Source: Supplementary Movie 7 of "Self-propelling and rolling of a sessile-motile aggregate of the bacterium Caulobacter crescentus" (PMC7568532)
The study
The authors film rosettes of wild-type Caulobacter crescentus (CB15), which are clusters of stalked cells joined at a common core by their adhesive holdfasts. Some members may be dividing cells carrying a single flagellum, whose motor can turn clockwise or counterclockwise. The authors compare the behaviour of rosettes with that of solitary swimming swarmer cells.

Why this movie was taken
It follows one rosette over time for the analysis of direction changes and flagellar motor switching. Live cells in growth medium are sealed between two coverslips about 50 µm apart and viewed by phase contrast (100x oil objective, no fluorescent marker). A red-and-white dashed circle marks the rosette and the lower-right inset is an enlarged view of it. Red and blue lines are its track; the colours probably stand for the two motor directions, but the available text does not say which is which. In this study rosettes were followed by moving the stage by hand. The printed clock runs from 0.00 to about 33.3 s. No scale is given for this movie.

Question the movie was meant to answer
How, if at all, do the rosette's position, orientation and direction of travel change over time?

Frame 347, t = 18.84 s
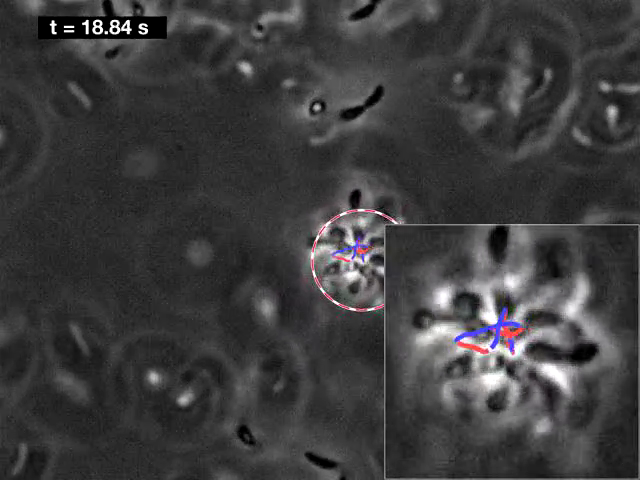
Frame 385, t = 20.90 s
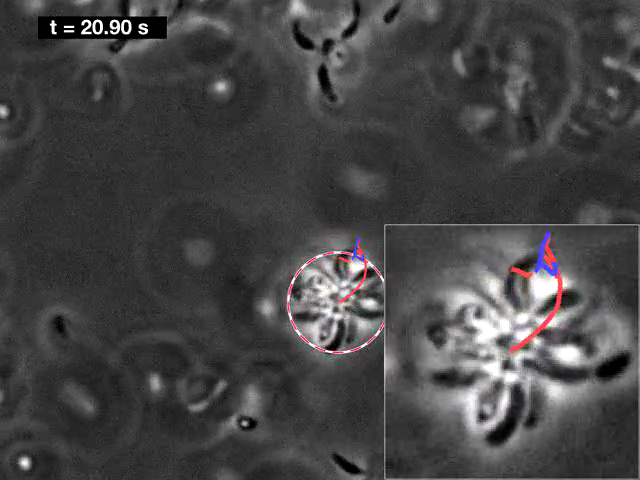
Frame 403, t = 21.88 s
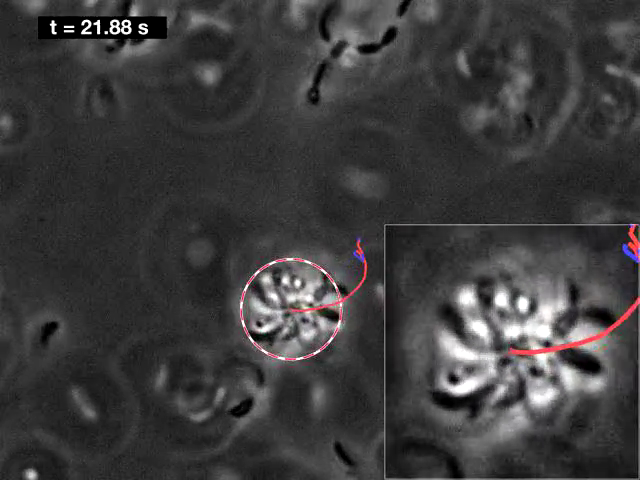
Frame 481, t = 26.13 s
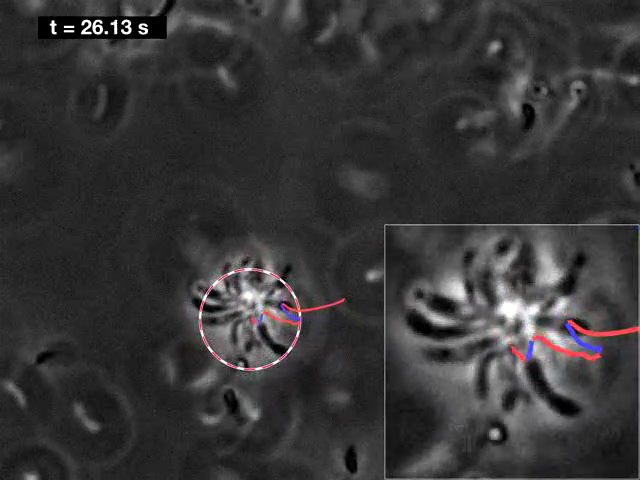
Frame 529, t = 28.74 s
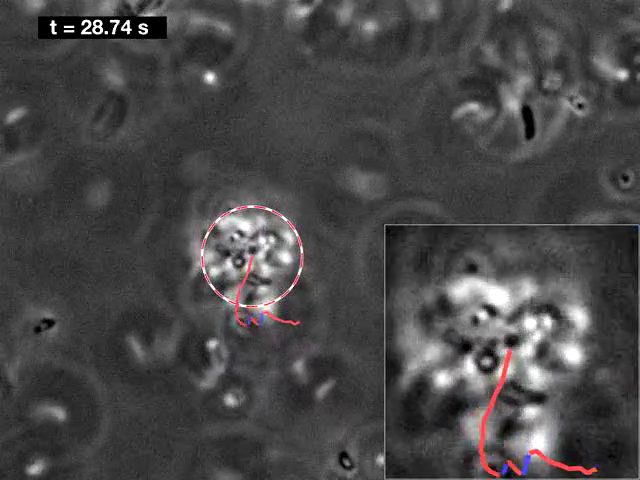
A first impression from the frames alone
The rosette moves away from its long pinched cell in one mode and toward it in the other, so that cell may carry the working flagellum. Seen, as rough angles from stills: at about 20.0 s the pinched cell projects upward and the rosette travels downward. At 22.9 s the long cell points to the lower right; the run has just gone left and slightly up, and the short retreat heads back toward the cell. At 24.7, 26.1 and 27.7 s a long lower-right cell is again roughly opposite the heading of the long-run mode, to within about 40°. Around 25.7 s the retreat is about 45° off the cell. Known: a predivisional cell carries its flagellum at the pole opposite the stalk, and clockwise rotation pushes the cell body while counterclockwise pulls. Inference: this cell may be the motor, and the longer, clockwise-turning runs would then be pushing runs with clockwise motor rotation. That would give a way to assign the annotated segments, which the notes left open. Purely radial thrust through the core gives no turning, so the flagellum must also be slightly tilted or off axis. The cell's identity through the gap at about 21.3 to 22.5 s is inferred.

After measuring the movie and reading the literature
A pinched cell trails its moving rosette
In one moving cluster of Caulobacter cells, a long cell pinched in the middle pointed roughly backwards in all 4 long-mode runs that could be scored, but it led only loosely in the reversals, more than one pinched cell was involved, and nothing shows which cell carries the working flagellum.

Three tests that the claim needs are missing. No flagellum can be seen, so the motor cell is not identified. The roll axis, which would separate thrust from rolling, came out at chance with no positive control. Image parity, on which the motor labels depend, was not checked. Figs 1 and 2 of the paper were read only as captions. No tool calls remain.

A Caulobacter rosette moves because a member, presumably a dividing cell, carries a flagellum. The first reader proposed that a long pinched petal is that cell.

The geometry is half there. In 4 of 4 scored red (long-mode) runs, a long or pinched cell trails within about 46 degrees of straight back. The best case, frames 367-397, is one cell followed without a break, 173-178 degrees from the heading and drifting to 141. One run, frames 101-115, lies outside the reader's window. The reversals are looser: in 6 of 6 scored blue segments the cell is in the leading half, but within 45 degrees throughout in only 1 of 6 (frames 419-423). The others reach 53-80 degrees, with both signs. Ten segments were scored, unblinded, in one rosette; many others could not be or were not.

It is also not one cell. In frames 421-429 the pinched petal fades while another constricted petal appears about 45 degrees away, so the cell trailing at 23-25 s is most likely a second predivisional cell. The suggested test, which petal holds the tightest angle, discriminates poorly: in frames 363-407 the body turned 121 degrees and the heading 133. That coupling is not universal, since in frames 285-295 they turned opposite ways. Pooled statistics are weak: long petals lead in blue, but red shows no first-harmonic alignment (p=0.78), and the held-out trailing sector gives p=0.062.

On mechanism, the movie description codes red as the counterclockwise motor. In Caulobacter clockwise pushes (PMC9568603), so under those labels a motor cell should lead in red, not trail. Either the cell is not the motor, the circulation rule is reversed here, or motion is not simple thrust. Red outlasts blue about 2:1, like push and pull on beads; this favours the reader only by analogy, and the paper's own rosettes spend slightly longer clockwise.

The paper plots the reversals and speculates that translation is perpendicular to the motor axis. In what I read it does not compare a visible petal with heading; a reviewer asked for that orientation. Bead-bound predivisional cells already show push-pull along the cell, so this is at most a new case of a known kind. Labelling flagella during motion would decide it. A pinched cell as motor is possible, about 35%, and not shown.

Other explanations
1. Coincidence in a rigidly turning rosette with many petals and more than one predivisional cell (about 40%). For: identity break, weak group statistics, blue misfits, unblinded selection. Against: 4 of 4 scored red runs trail, one of them outside the reader's window.
2. Rolling with translation perpendicular to the motor axis, as the authors speculate (about 20%; may combine with others). For: Figs 3a and 4b. It would put the motor cell near 90 deg to the heading or end-on. My optical-flow axis was at chance (mean 42 deg from heading, 47 from cell; chance 45) and was not validated, so it tests nothing. The wall gap for this movie was not found.
3. Shape or drag aligns long petals with travel (about 5%). For: long petals lead in blue. Against: no first-harmonic alignment in red.
4. Tracking or overlay artefact (unlikely). No repeated frames. One background box moved at most 2.6 px per 20 frames; the other gave up to 11.8 px, perhaps because it contains moving cells, so drift is not fully excluded. The red track hides part of the trailing sector.

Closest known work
PMC9568603 (opened, passages; nearest): predivisional Caulobacter held to a bead by the stalked side push when the motor is clockwise (about 2.2 s) and pull when counterclockwise (about 1.2 s). Same push-pull along the cell; differs in being a bead, with the flagellated pole identified by geometry. Left as new: only the measured angle of pinched cells to heading in one rosette. PMC7568532 (source, opened): same rosettes, reversals and single-motor argument; differs in inferring perpendicular translation and not tracking a cell. PMC5711944 (Pseudomonas push/pull) seen in search only, not opened.

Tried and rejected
Tightest-angle test across petals: not run petal by petal; judged uninformative because body and heading co-rotate in the long run. Longest-petal statistic: red null, held-out sector p=0.062. Optical-flow roll axis: at chance, no positive control. Colour from nearest tip pixel unreliable where the track retraces; replaced. Rotation correlation was low (below 0.6) in many frames at reversals. Movies 2 and 4: overlays.

